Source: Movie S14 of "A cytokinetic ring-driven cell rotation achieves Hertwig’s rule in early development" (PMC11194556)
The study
The authors ask how the division axis is set relative to a cell's geometric long axis when early embryonic cells divide inside a confining shell. They use C. elegans two-cell embryos and mouse zygotes.

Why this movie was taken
It is one of the mouse recordings. A CD-1 mouse zygote, with no genetic or drug treatment mentioned, was drawn into a glass capillary (inner diameter 80 to 90 µm for mild compression), so that its shell, the zona pellucida, has a long and a short axis. Left: differential interference contrast (DIC) image, no fluorescent label, focused on the central plane. Right: same image with blue arrows for cytoplasmic flow measured by particle image velocimetry, and two blue circles for the spindle poles. The poles were marked by hand in the first frame, at anaphase onset; later positions are inferred from local flow, not seen directly. Kept at 37 °C. Clock in hh:mm, 00:00 to 06:17, about 1 min per frame. Scale bar 20 µm.

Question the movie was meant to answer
How is the division axis oriented relative to the long axis of the compressed shell, and does this change over time?

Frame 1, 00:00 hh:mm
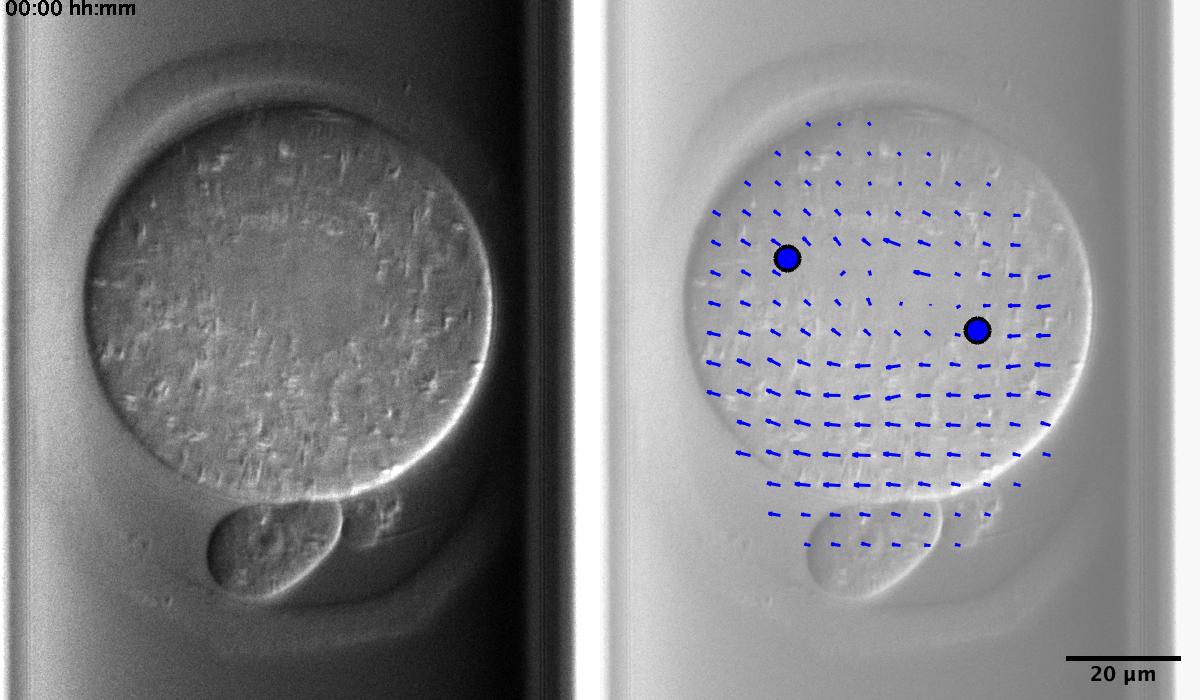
The mouse zygote is about to split into two blastomeres inside its zona pellucida, the elastic glycoprotein shell that the capillary has squeezed into a longer shape along the tube. Normally the anaphase spindle separates the chromosomes, then signals from its midzone and the overlying cortex activate RhoA and build an actomyosin ring midway between the poles. Mouse zygotes lack centrioles and, from other work, have few astral microtubules, so their spindles have little means of sensing distant cell edges. The experiment asks whether the division axis follows the shell's long axis from the start or comes to align with it later, for example if the dividing cell is turned by its container.

At marked anaphase onset, the zygote is still round, about 70 µm across, with no furrow. No pronuclei are visible, and a granule-poor central zone probably marks the spindle, which excludes organelles. The hand-marked poles lie about 35 µm apart, roughly 70° from the long axis, so the spindle starts nearly crosswise. The cell nearly fills the shell's width but leaves fluid-filled space at both ends. Two polar bodies occupy one end; the larger, with a nucleus-like ring, is probably the second, and the granular one a degenerating first. Flow arrows mostly share one direction, even over the polar bodies, suggesting slight whole-embryo drift rather than streaming alone.

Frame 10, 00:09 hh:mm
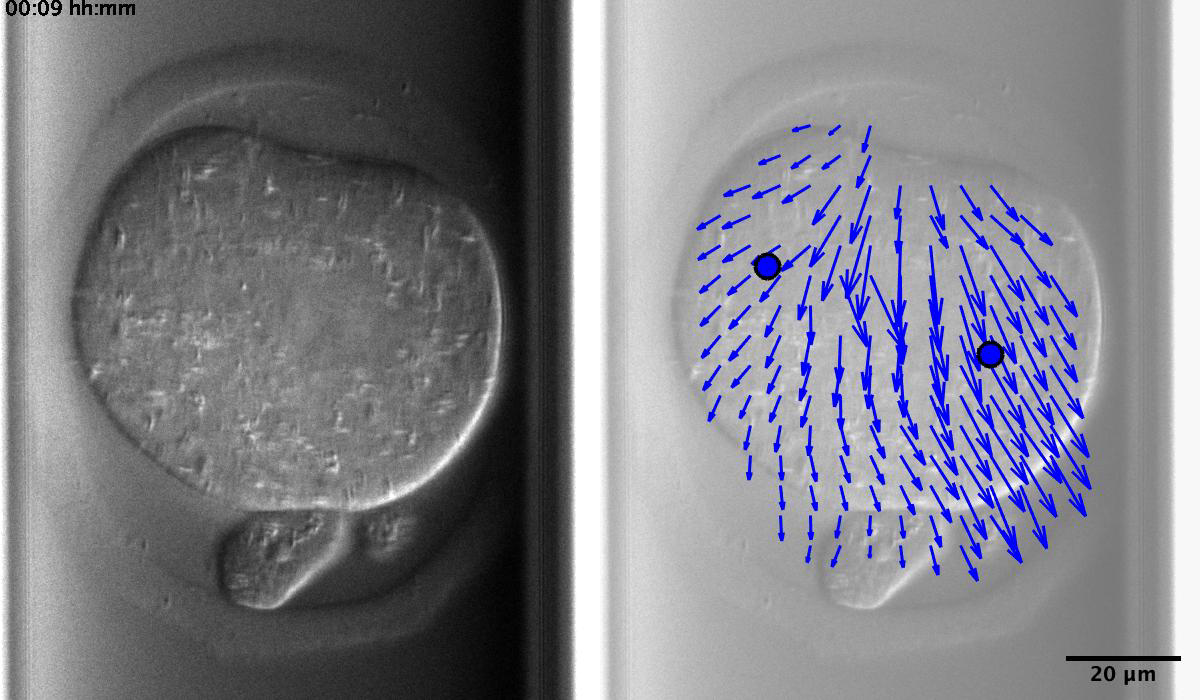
The zygote has begun cytokinesis, and its furrow forms where the nearly crosswise spindle would place it rather than where the shell's shape would. For about four minutes the cell stays round with weak flow. By 00:06 its surface flattens at the end away from the polar bodies, and by 00:09 it indents midway between the inferred poles. The opposite cortex is only flattened so far. The contractile ring is therefore probably tightening unevenly, perhaps because the polar bodies and shell support the cell there.

Cytoplasm streams inward from the furrow and splays toward both future daughters, as expected if the equatorial cortex is squeezing it poleward. The cell widens from about 71 to 74 µm, and the inferred poles part from 35 to 41 µm. Flow toward the polar bodies includes some whole-cell shift, since the larger one is pushed along and reshaped. The axis still lies about 70° from the long axis, so alignment has not begun.

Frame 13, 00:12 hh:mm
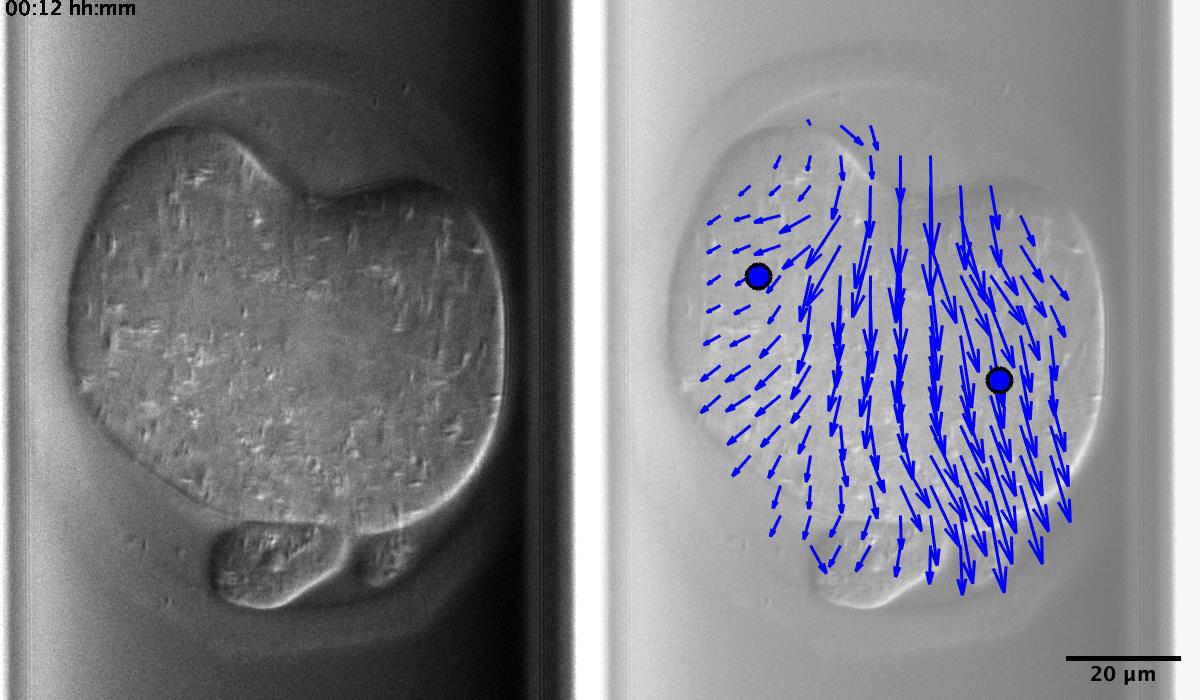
The contractile ring is ingressing mainly from one side, turning the shallow dent into a notch about 7 µm deep while the cortex over the polar bodies still has no clear furrow. The notch lies close to the midplane between the inferred poles, which supports spindle-directed furrow placement. Cytoplasm streams away from the notch and fans into both future daughters. The cell is now about 76 µm wide, and the side of one forming daughter has straightened, probably as the shell begins to resist it.

The two halves are not displaced equally. The half beside the smaller polar body shifts toward the polar-body end, while the other barely moves; both polar bodies are displaced or flattened. The inferred poles part from 41 to about 46 µm, and their axis tilts steadily but by only about 2°, to roughly 67° from the long axis. One-sided furrowing in a tight shell could produce this torque, but the tilt is too small to call alignment, and some flow remains whole-cell shift.

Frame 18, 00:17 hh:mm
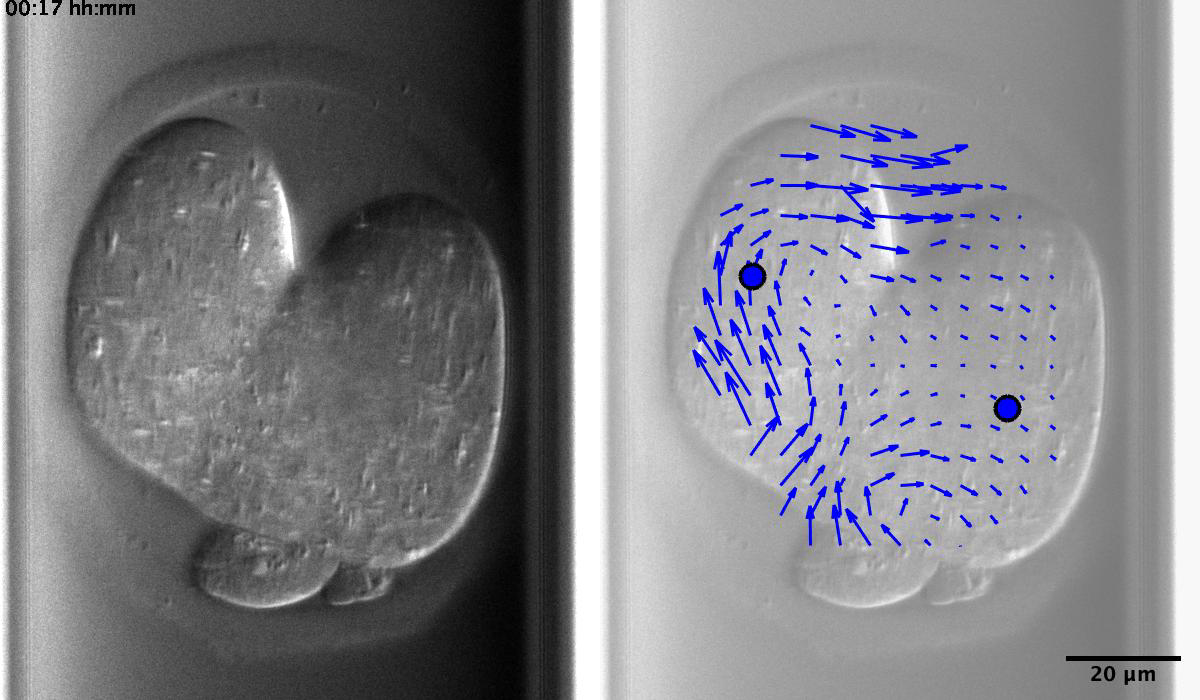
The contractile ring has cut deep from its leading side, and the two forming blastomeres are starting to slide past each other. The furrow advances about 12 µm in five minutes, to roughly 20 µm deep, and becomes a sharp cleft between rounded lobes. The cortex beside the larger polar body only now bends slightly inward, and cytoplasm streams in from there at 00:17, so the lagging side of the ring has probably begun to tighten.

The cell stays about 76 µm wide, as if the shell's sides stop it broadening. Instead, the daughter beside the smaller polar body extends about 5 µm toward that end, squashing both polar bodies, while the other lobe edges slightly the opposite way. Flow splits accordingly, turning back through the latter daughter by 00:17, which whole-embryo drift cannot explain. The inferred poles part to about 50 µm and tilt from 67° to 63°, mostly before 00:15. This suggests early, passive turning by furrowing against the shell, still far from alignment.

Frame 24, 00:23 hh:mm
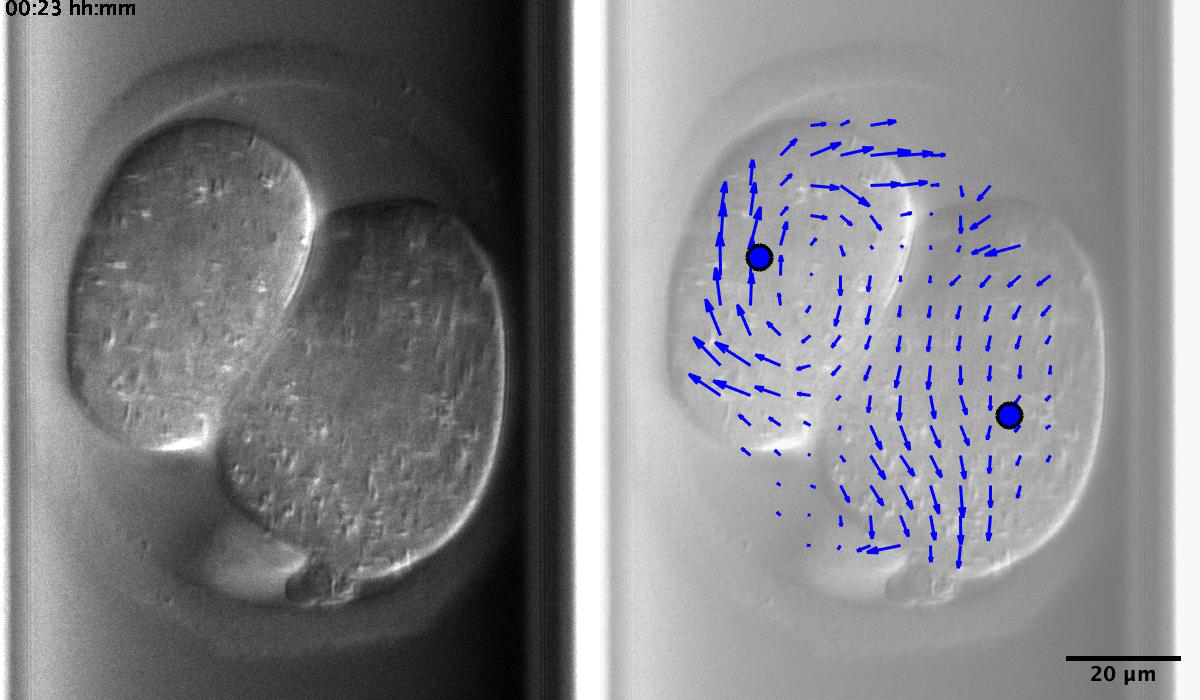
The contractile ring has finally closed from its lagging side, and the zygote is now two blastomeres. The cortex beside the larger polar body dents by about 00:18, supporting the late tightening suspected earlier, and becomes a deep cleft by 00:21. By 00:23 a continuous boundary separates the daughters in this plane, though a thin midbody bridge could persist.

At the leading side, the open cleft becomes about 8 µm shallower as the daughters' facing membranes press together. Probably the rounding cells are pushed together by the shell, perhaps with adhesion helping.

Cytoplasm circulates within the daughter farther from the polar bodies, while flow in its sister runs toward them in pulses, strong at 00:20 and weak at 00:21. That sister pushes farther into the polar-body end and crowds the larger polar body, now blurred. The inferred poles barely separate further (50 to 51 µm), but their axis tilts from 63° to 58°. Turning therefore continues through ring closure, but alignment remains far off.

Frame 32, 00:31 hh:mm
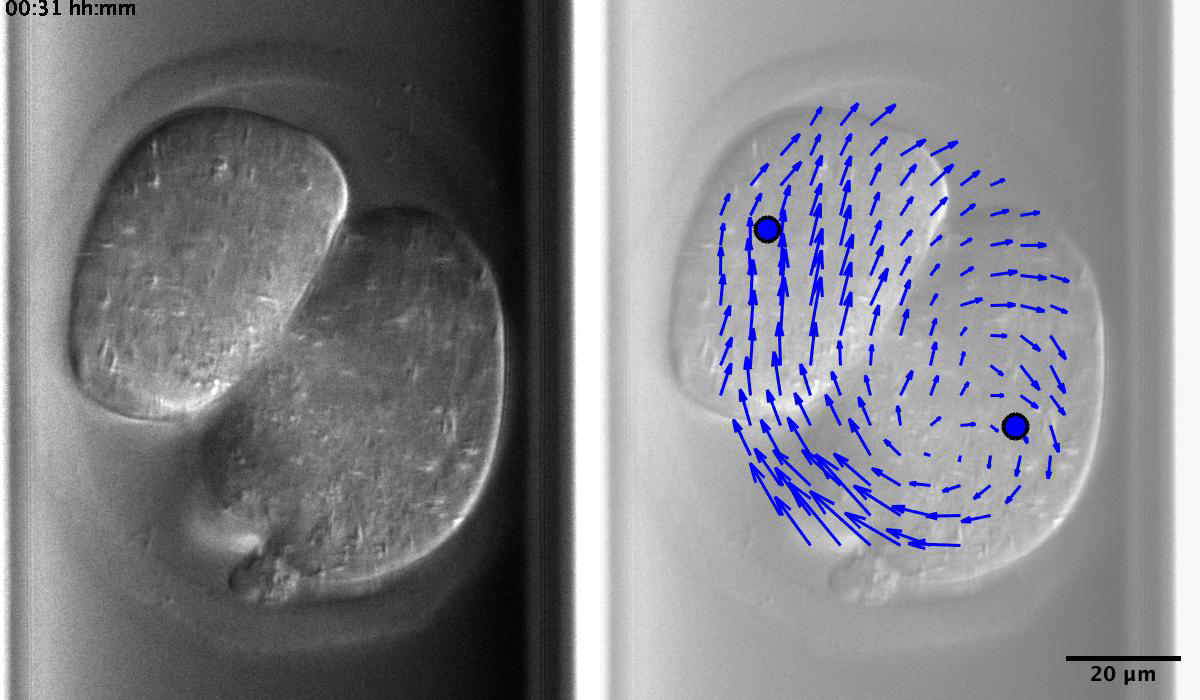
The two blastomeres keep turning inside the shell, and the motion changes from sliding past each other to mostly rotating as a pair. Until about 00:24, the daughter beside the polar bodies still flows toward them. The flow weakens by 00:26, and from 00:27 one broad swirl sweeps around the polar-body end and up through the sister. Because it crosses the cell boundary coherently, it probably reflects moving cells more than streaming within them.

The cells confirm this: their contact line swings by roughly 10°, the sister advances away from the polar-body end, and the smaller polar body is carried along in the same sense while the shell stays put. The inferred poles turn steadily from 58° to about 52° and part from 51 to 55 µm. Turning thus outlasts visible furrowing, probably as the shell pushes the pair toward its roomier ends.

The contact is blurred in its middle, perhaps because it tilts out of focus, so complete separation is less certain than the last note implied.

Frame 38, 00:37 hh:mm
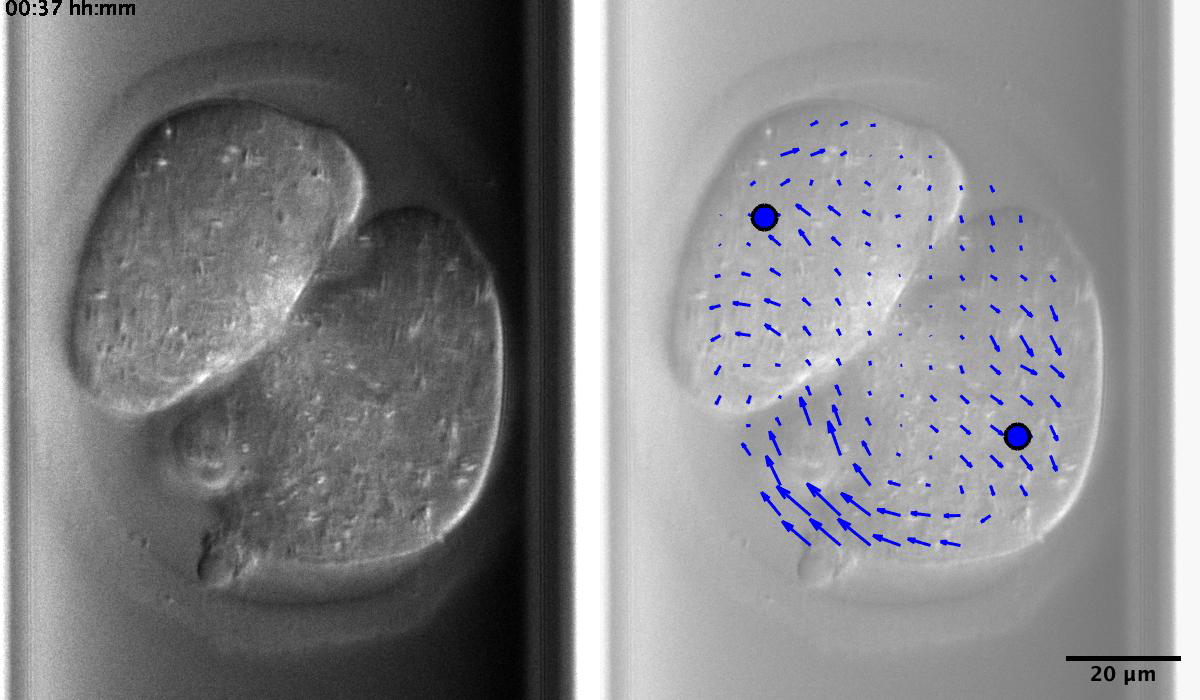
The pair keeps turning inside the shell, but the rotation is running down. The broad swirl through both blastomeres is still strong at 00:32, weakens unevenly, and by 00:36 to 00:37 remains clear mainly around the polar bodies. The inferred poles turn only from about 52° to 49°, while their separation grows from 55 to 58 µm, as weak flow diverges toward the outer sides of the two cells. The spindle has probably disassembled by now, so these points mainly trace cytoplasm.

The contact still swings by about 10°, partly because the blastomere farther from the polar bodies reshapes: its rounded lower lobe flattens obliquely against its sister. The larger polar body moves into the cleft between them, rounds up and shows its nucleus-like ring again, while the smaller one follows in the same sense. Crowding at that end has probably eased, leaving less push for further turning. The contact edge is now more continuous, which favours separation, though a midbody link could remain.

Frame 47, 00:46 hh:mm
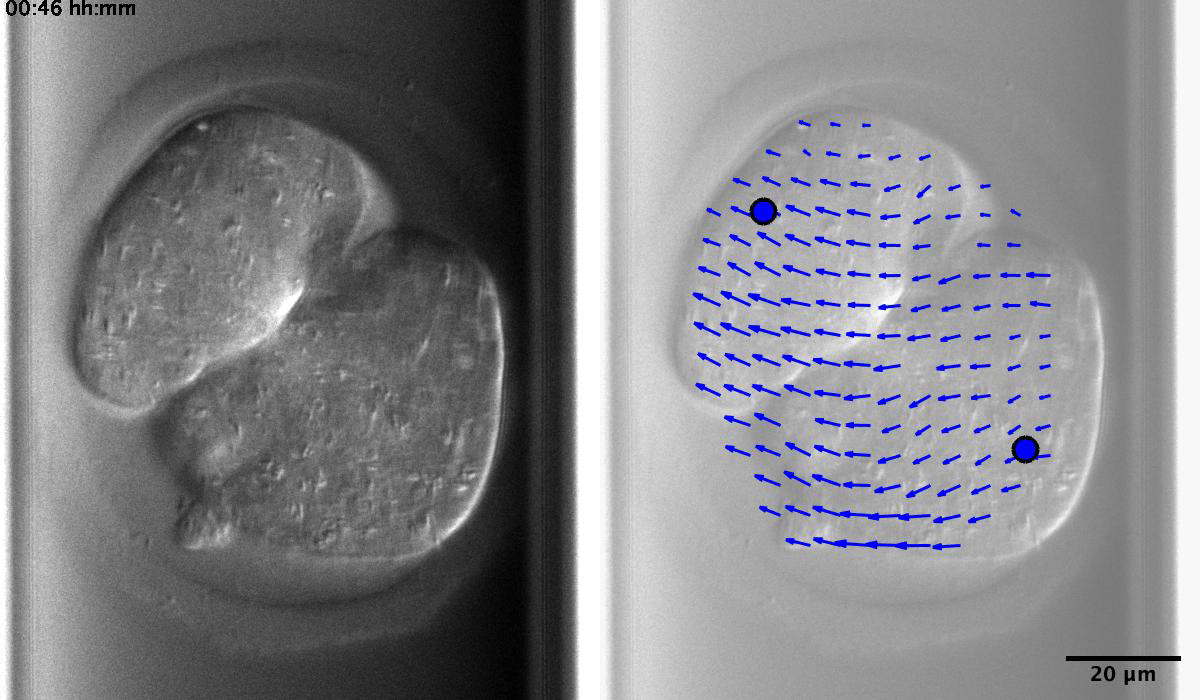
The two blastomeres are still turning, but more slowly, and well short of the shell's long axis. The inferred poles move only from about 49° to 48° over nine minutes, compared with 3° in the previous six, and part from 58 to 61 µm. Granules across the pair nevertheless rotate by about 3° in the same sense, slowing from roughly 0.4° to 0.3° per minute, while the cell contact barely swings. The cytoplasm is therefore still being carried round although the boundary and the inferred axis hardly move. The push driving rotation has probably weakened as the cells settled against the shell and each other.

The clockwise flow around the polar bodies and through both cells weakens but is still recognisable at 00:42, with later flow varying from frame to frame. The uniform flow at 00:46 crosses both cells and the polar bodies alike, so it probably reflects a small shift of the whole embryo rather than streaming.

The cells still adjust locally: the smaller polar body creeps about 7 µm toward the cleft, and the larger one blurs against its neighbour. At the opposite cleft, the farther blastomere's edge now appears doubled, so the pair may be tilting slightly out of focus; some turning could therefore be hidden from this view.

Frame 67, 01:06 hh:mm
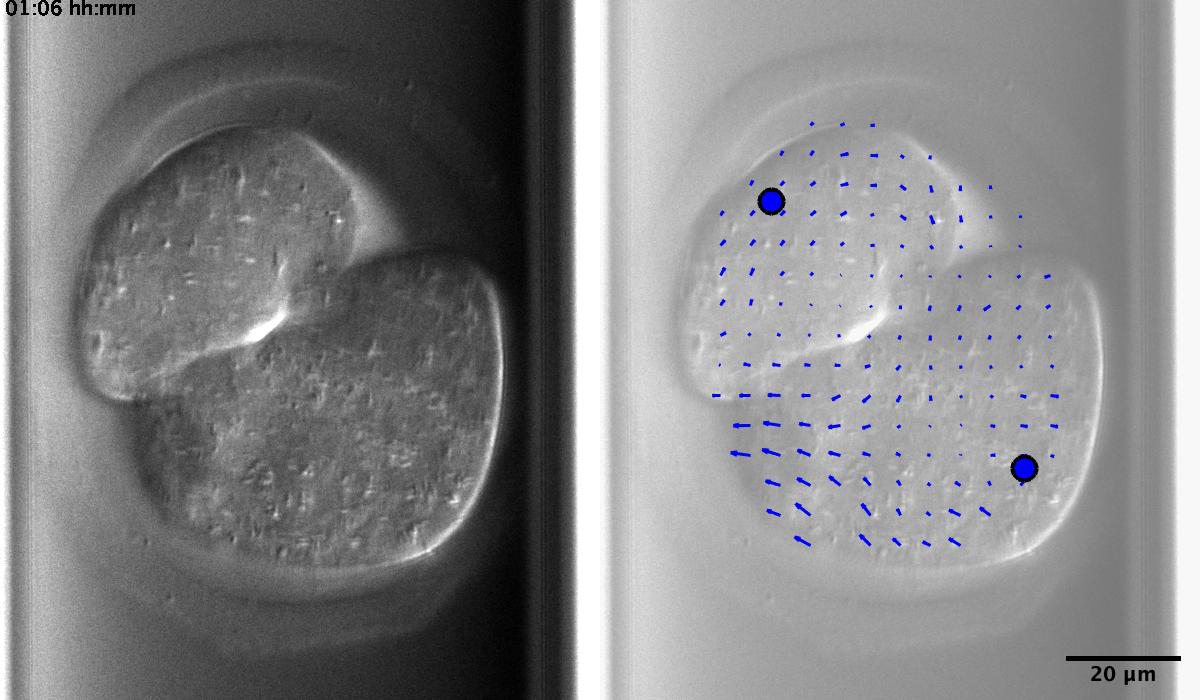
The blastomere pair keeps turning slowly toward the shell's long axis. The inferred poles move from about 48° to 43° in 20 minutes, much slower than during ring closure, and part from about 61 to 64 µm. Granules across both cells rotate by about 5°, and the cell contact swings by roughly 10° in the same sense, so this is not just drifting cytoplasm under the markers. Flow is weak and variable apart from a coherent sweep across both cells at 00:59, which fades by 01:06, but the turning goes on steadily at about a quarter of a degree per minute. The shell probably still pushes the pair toward its roomier ends, opposed by friction and crowding.

The pair probably also rolls or shifts in depth. Both polar bodies blur and merge with the neighbouring blastomere's outline, which looks broader as its sister's shrinks slightly. Opposite growth of two newly divided cells is unlikely this quickly, so some realignment may lie outside this plane.

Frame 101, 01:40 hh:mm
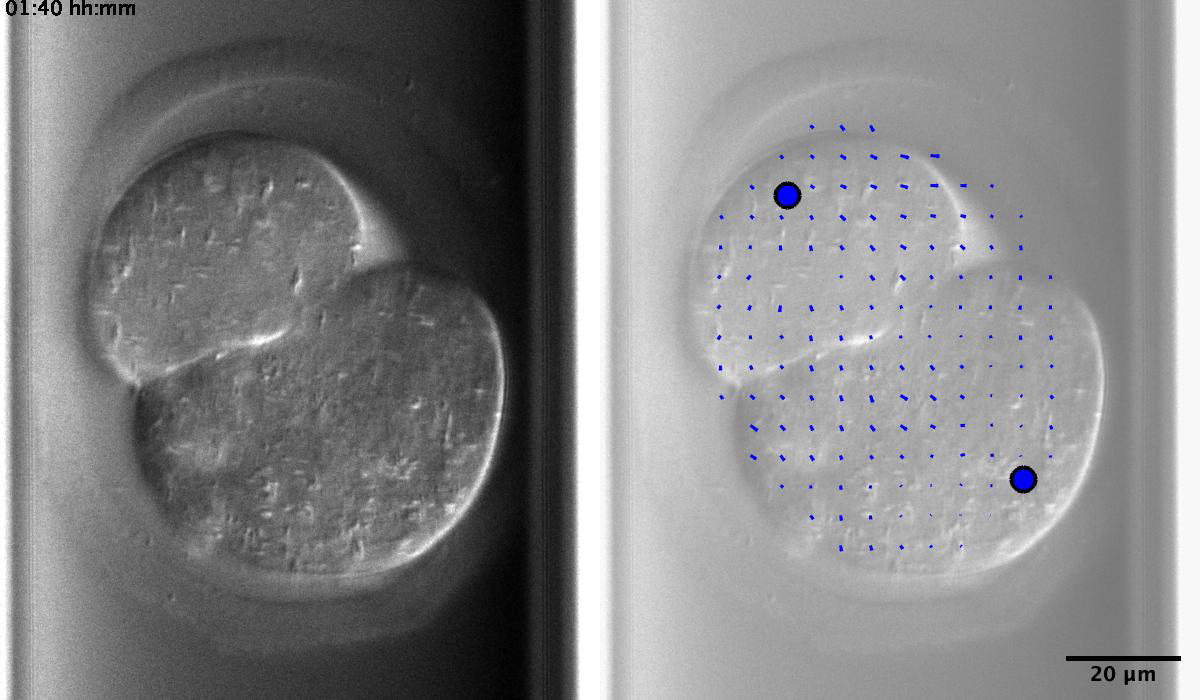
The blastomere pair makes another small turn and then appears to settle, still oblique to the shell's long axis. The inferred poles go from about 43° to 40°, almost all by 01:23, and then hold, while their separation stays near 64 to 65 µm. A coherent clockwise sweep at 01:12 accompanies the turning, and granules rotate by about 3° before they too stop. The strong, uniform flow at 01:23 is probably a whole-embryo shift, and later flow is weak.

The cells also become rounder: the blastomere farther from the polar bodies draws in its pointed lobe beside their cleft, and the contact straightens and swings by roughly 5° in the same sense. Cortical tension is probably rounding each cell, while the shell and adhesion flatten the membranes together. That could bring the pair close to mechanical balance.

The contact remains indistinct toward the opposite cleft, so the cells probably still overlap in depth. The polar bodies cannot be clearly separated from the neighbouring cell, and no interphase nucleus is distinct yet.

